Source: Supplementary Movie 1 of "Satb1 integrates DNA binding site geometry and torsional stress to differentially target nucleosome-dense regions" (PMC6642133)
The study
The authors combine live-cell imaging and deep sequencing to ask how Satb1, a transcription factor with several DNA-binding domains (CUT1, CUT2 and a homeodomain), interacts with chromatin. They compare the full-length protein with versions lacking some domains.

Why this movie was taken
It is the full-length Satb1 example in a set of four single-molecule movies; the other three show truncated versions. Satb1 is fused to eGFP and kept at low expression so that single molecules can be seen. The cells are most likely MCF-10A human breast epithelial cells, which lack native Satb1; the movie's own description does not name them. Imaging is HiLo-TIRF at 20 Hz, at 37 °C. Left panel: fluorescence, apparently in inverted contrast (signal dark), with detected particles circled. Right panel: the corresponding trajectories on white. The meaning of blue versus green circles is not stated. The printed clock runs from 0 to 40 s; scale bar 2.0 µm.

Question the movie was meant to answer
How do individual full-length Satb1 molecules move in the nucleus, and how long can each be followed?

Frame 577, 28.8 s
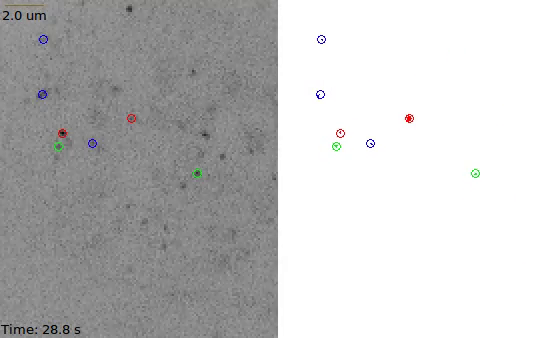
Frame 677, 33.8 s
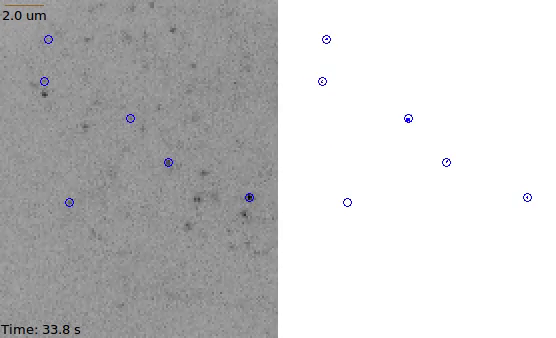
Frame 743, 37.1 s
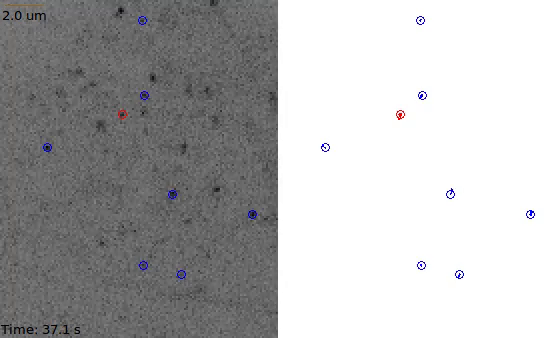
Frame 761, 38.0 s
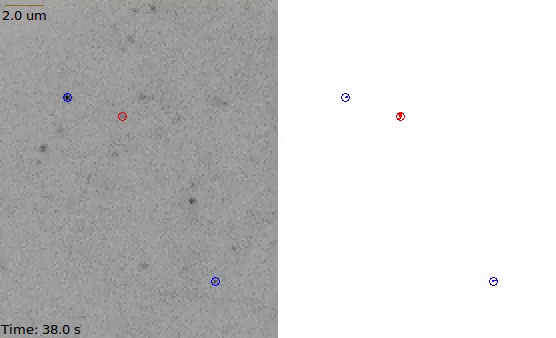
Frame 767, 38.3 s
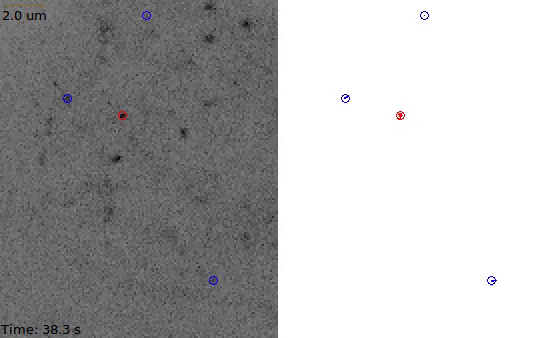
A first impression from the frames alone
The left-hand Satb1 site stays in use well past its 5.4 s track, to at least 36.6 s. Seen: the notes end this track at 33.4 s with signal still in place at 33.8 s. On the contact sheets a shorter-class track sits at the same place at 34.2, 35.4 and 36.6 s, within about 0.1 µm of its position at 28.6-33.1 s. My notes treated the later tracks as a separate stay and the summary omits this site. Joined together, it is used for about 8.6 s. At 37.1 s the nearest tracked molecule is about 1 µm away, so the site does end. Inference: either one molecule was held throughout and split by missed detections, or a preferred site was refilled within about a second. Either reading raises the long tail beyond the 6.1 s maximum track.

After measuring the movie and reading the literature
One Satb1 site's track broke while still lit
In one cell nucleus, a spot of fluorescent Satb1 that the tracking software shows as three separate stays remained faintly lit in every sampled moment between them, so the place was visibly occupied for about 10.8 seconds rather than the 5.4 seconds of its longest displayed track.

What was claimed. The left-hand Satb1 site stays in use after its 5.4 s track, to at least 36.6 s, by a held molecule whose track split or by refilling.

What could not be tested. Whether it is the same molecule; the skipped alternate frames; brightness steps. Only one cell per construct is shown.

What is there. Confirmed at this one site. Circles sit there at 28.0-33.4, 33.9-35.7 and 35.9-36.7 s, within about 0.1 um: three displayed tracks. The raw signal is at background before 28.0 s and above it in all five circle-free kept frames between the tracks; random places match the gap's mean signal one time in a thousand. A fainter spot, clear only on averaging, persists to about 38.8 s and then goes. Visible occupancy is about 10.8 s.

What it means. The simplest reading is a broken track: the Methods mention no gap closing and drop pieces under 0.5 s. Same-place restarts within 1 s exceed chance in all four movies: 43/276 full-length, 26/259 deltaHD, 38/207 N-C1 and 9/41 N tracks, against nulls of 2.2, 3.2, 1.1 and 0.2. Of 116 such gaps, 91 carry more light than random places, but 34 include at least one frame at background, most often in N-C1 (19/38). So broken tracks probably explain most restarts, not all. Returns after 1-4 s also exceed chance and may be blinking or the paper's hotspots.

Size of effect. Joining gaps up to 0.5 s raises the mean displayed stay from 1.21 to 1.39 s (full length), 1.17 to 1.29 (deltaHD), 1.33 to 1.60 (N-C1) and 0.78 to 0.94 (N). N stays shortest, so in these four cells the paper's main contrast survives.

In print. The paper describes repeated arrival and departure at hotspots, shows spot traces in Fig. 1, and plots tracks to about 25 s in Fig. 7, so this stay does not extend its tail. That gaps shorten measured stays is stated for another factor, and gap filling is established. What remains is a modest caution with counts for these movies: a same-place return need not be a new arrival. The movie's blue/green boundary also sits near 2 s, not the 1 s given to reviewers.

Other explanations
1. Fast refilling of a favoured site: 0.15 here. For: the paper reports repeated arrival and departure; FL returns exceed the null at 1-2 s (18 vs 1.6) and 2-4 s (22 vs 3.5); 34/116 gaps touch background. Against here: 0 of 5 circle-free kept frames between the tracks was at background. The N construct also shows restarts (9/41), but from one cell and few events.
2. Small oligomer losing or bleaching one copy: 0.2, overlapping the best explanation. For: higher early signal and a low plateau at 36.8-38.8 s; dimer/tetramer Satb1 is discussed in the paper. Against: brightness recovers after the gap; defocus or a dim state fits equally; steps could not be tested.
3. Chance: <0.02 (43 restarts against 2.2±1.5; site fraction 0.001).
4. Frame-wide loss: <0.05. Six other tracked spots kept signal and circle in frame 717, although a second gap at another site also includes frame 717.
5. Drift: <0.02. Repeated tracks at other sites stay within 1-2 px over 8-10 s.

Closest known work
Nearest: PMC5855320 (Su(H)/CSL; passages opened). Same: no detection gaps allowed, and it states that short-exposure SMT likely underestimates dwell times because of gaps from transient disappearance and bleaching. Differs: other protein, fluorophore and exposure; no per-site trace or count in the passages read. PMC5482060 (steroid receptors; passages opened): single-frame gaps attributed to blinking are filled, bleaching corrected. PMC4381973 (Sox2 clusters; passages opened): considers whether blinking distorts apparent stable binding, concludes a bleaching-dominated decay. PMC6642133 (source; opened): repeated visits at hotspots. PMC9926182 (opened): no match. Six searches found no Satb1 paper on this. Left as new: only the Satb1 instance and its counts in these four movies.

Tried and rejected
A first ring detector failed and was replaced by an exact template; a first intensity script returned nothing and was rewritten. Positive control: the measure jumps from ~0 to >10 at 28.0 s. Rejected: chance, drift, frame-wide loss; the idea that this stay lengthens the published tail; the idea that every restart is a lit gap (34/116 gaps have a background-level frame); the idea that it is peculiar to full-length Satb1. A z<1.5 frame does not prove absence, since a dim spot near threshold can read that low. Colour classes affect my linking: a few durations outside their class (e.g. blue 2.5-2.9 s) are likely linking errors.

